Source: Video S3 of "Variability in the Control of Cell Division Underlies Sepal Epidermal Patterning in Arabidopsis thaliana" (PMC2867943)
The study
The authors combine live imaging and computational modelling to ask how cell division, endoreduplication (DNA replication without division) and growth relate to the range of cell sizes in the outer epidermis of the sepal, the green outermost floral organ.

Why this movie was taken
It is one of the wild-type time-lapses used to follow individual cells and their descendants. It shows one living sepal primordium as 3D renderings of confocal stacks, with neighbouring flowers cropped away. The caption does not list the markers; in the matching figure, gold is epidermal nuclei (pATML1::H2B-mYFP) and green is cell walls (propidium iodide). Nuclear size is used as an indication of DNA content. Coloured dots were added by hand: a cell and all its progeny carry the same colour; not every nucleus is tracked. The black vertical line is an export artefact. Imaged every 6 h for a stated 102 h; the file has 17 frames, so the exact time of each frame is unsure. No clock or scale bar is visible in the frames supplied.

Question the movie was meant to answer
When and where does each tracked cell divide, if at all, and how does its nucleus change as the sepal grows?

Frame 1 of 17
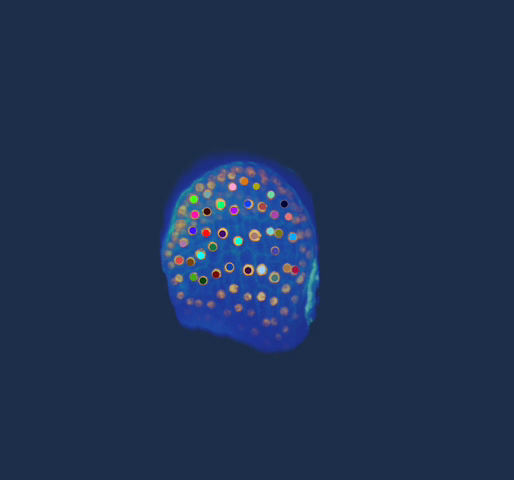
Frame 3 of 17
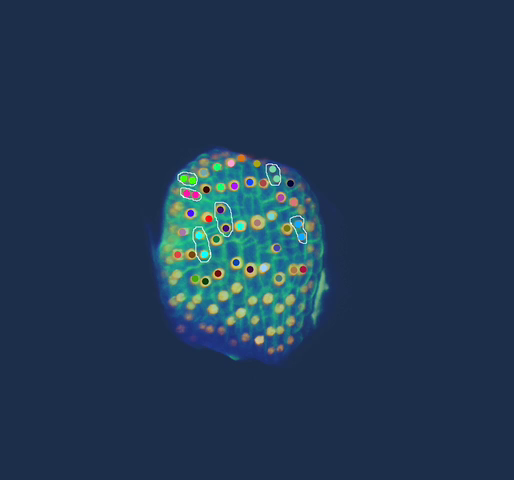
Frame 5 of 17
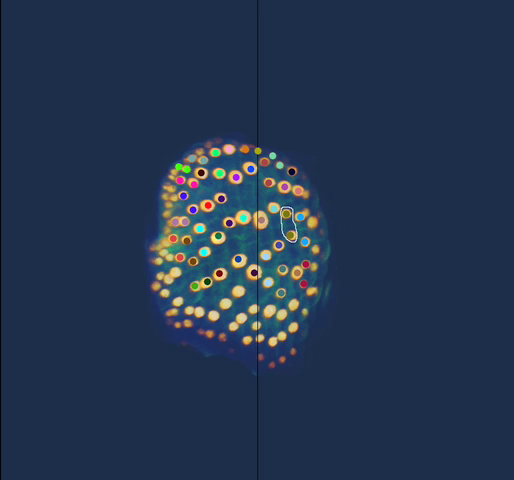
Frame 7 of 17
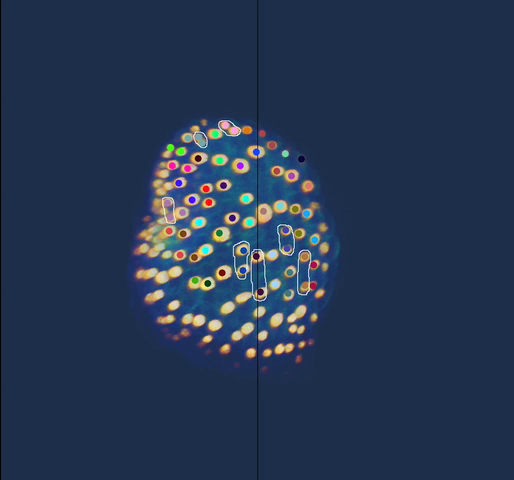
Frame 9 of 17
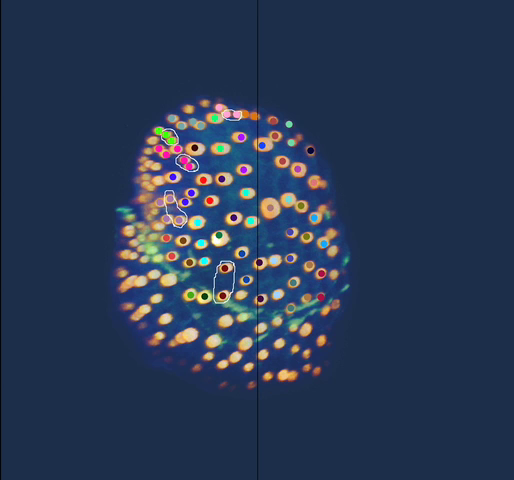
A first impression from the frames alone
A cell with an apparently endoreduplicating nucleus divides late, and both daughters then stop. Seen: the central nucleus is already large in frame 1, enlarges to frame 10, and is replaced by two large daughter nuclei by frame 12. Neither daughter divides by frame 17. Established: cells that have begun endoreduplication very rarely return to mitosis. Inference: either a G2 lasting at least most of 60 h, or mitosis after extra replication giving polyploid daughters. The shared stopping of both daughters suggests the exit may have been set before or during that division. Projected area cannot give DNA content.

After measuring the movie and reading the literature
The known exception: a swollen sepal cell divides
One sepal skin cell whose nucleus had swelled as if copying its DNA without dividing nevertheless divided late in the movie, and the original authors already point out this very cell as a rare exception.

Giant sepal cells form when an epidermal cell stops dividing but keeps copying its DNA. The first reader saw one central nucleus swell as if on that path and then divide, after which both daughters stayed single. The decisive test, DNA content, cannot be run on this dotted rendering, so what follows separates what is seen from what is inferred.

Seen: one cell, one division. The copper-rose nucleus grows from 143 px in frame 1 to 438 px in frame 10, is narrow and drawn out in frame 11, and is two outlined daughters of 324 and 248 px in frame 12. Thresholds shift these areas by less than 10%. It exceeds 11 of 11 other matched mothers, 161-343 px. Dot-free panels of what appears to be this same sepal in Figure S4 show a single large nucleus early on. Both daughters remain single for the 6 frames left.

Inferred: extra replication. My first signal ratios were biased by the dots. After correction, the daughters carry about 2.0 times the signal of newborn neighbours in frame 13 and 2.5 in frame 12, but only 1.29 in frame 14. The mother was 1.12 to 2.0 times ordinary mothers in eight same-frame comparisons, and only 1.12 to 1.24 in three of them. I therefore put at least one extra round, perhaps 8C to two 4C daughters, at about 60%. A long G2 is a strong rival at about 35%: the paper says nuclei start as 2C or 4C, and its Figure 3I has cycle times tailing to about 70 h.

Not supported: that a shared exit was set before or during the division. That rests on one pair watched for about 30 h. The spring-green lineage, enlarged to 343 px, divides in frame 14 after about 72 h, and 1 of its 2 daughters appears as two nuclei in frame 17. It may be an ordinary long cycle, but it shows that a late division need not stop both daughters.

Repeats: none seen by eye in 5 other movies, not all frames, nothing measured; a weak negative.

Novelty: the source Results and the Video S3 caption report this very nucleus as the rare endoreduplicating cell that divides. Figures 2, 3, 5, 8, S1 and S4 add no view of its division. Later work treats exit as almost irreversible or builds that into a model. The event is confirmed and already published; what is left is a few uncalibrated numbers and a short record of the daughters.

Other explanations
(1) Long G2 at 4C giving 2C daughters, about 35%. For: the paper says all nuclei start as 2C or 4C; its Fig. 3I shows cycle durations with a thin tail to about 70 h, so a wait of 54-60 h is rare but within the ordinary range; spring green waited f2-f14 (about 72 h), grew 109 to 343 px and divided; Fig. 8F says longer cycles give larger cells; the low signal ratios above. Against: daughters about twice newborns in f13. (2) Overlap or mis-tracking, about 4%: against it are a single round nucleus without dots in Fig. S4 C-D at time points 2 and 3, smooth tracking to f10 and the authors' caption. (3) Export or render artefact, about 1%: same magnification at all times by Methods of Fig. S4; stable across thresholds. (4) Shared pre-set stop in both daughters: not testable; in the one comparison lineage, 1 of 2 late daughters is replaced by two smaller nuclei by f17 (204 px to 138 and 125).

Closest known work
PMC2867943 (opened): nearest; same cell, movie and reading. Left over: nuclear size and signal numbers and the daughters' 30-h fate, which are description only. PMC5333958 (opened by passages): 2C cells above, or 4C cells near, the ATML1 threshold still divide; its model imposes that once-endoreduplicated cells cannot divide; no 8C division found in the passages read. PMC12599956 (opened by passages): an endoreduplicating cell 'almost never re-enters the mitotic cycle', citing [10], which I take to be the 2010 paper. PMC10680605 (opened by passages): giant cells continue to endoreduplicate; no such division found in the passages read.

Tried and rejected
First signal ratios (1.5-2.2 for daughters) came from images in which dark dots removed red signal from other nuclei and copper-rose dots did not; corrected by filling a 5-px disc, giving 1.29-2.5. Mother vs summed daughters across frames (57.8k in f10 vs 70k in f12) rejected as uncalibrated. Mothers: 1 of 12 (purple, f8) dropped, matched 11 px off. Spring-green f4-f7 points (9-10 px off), and its f15 position (not located), not relied on. Other movies not measured because dots cover nuclei and brightness changes strongly.

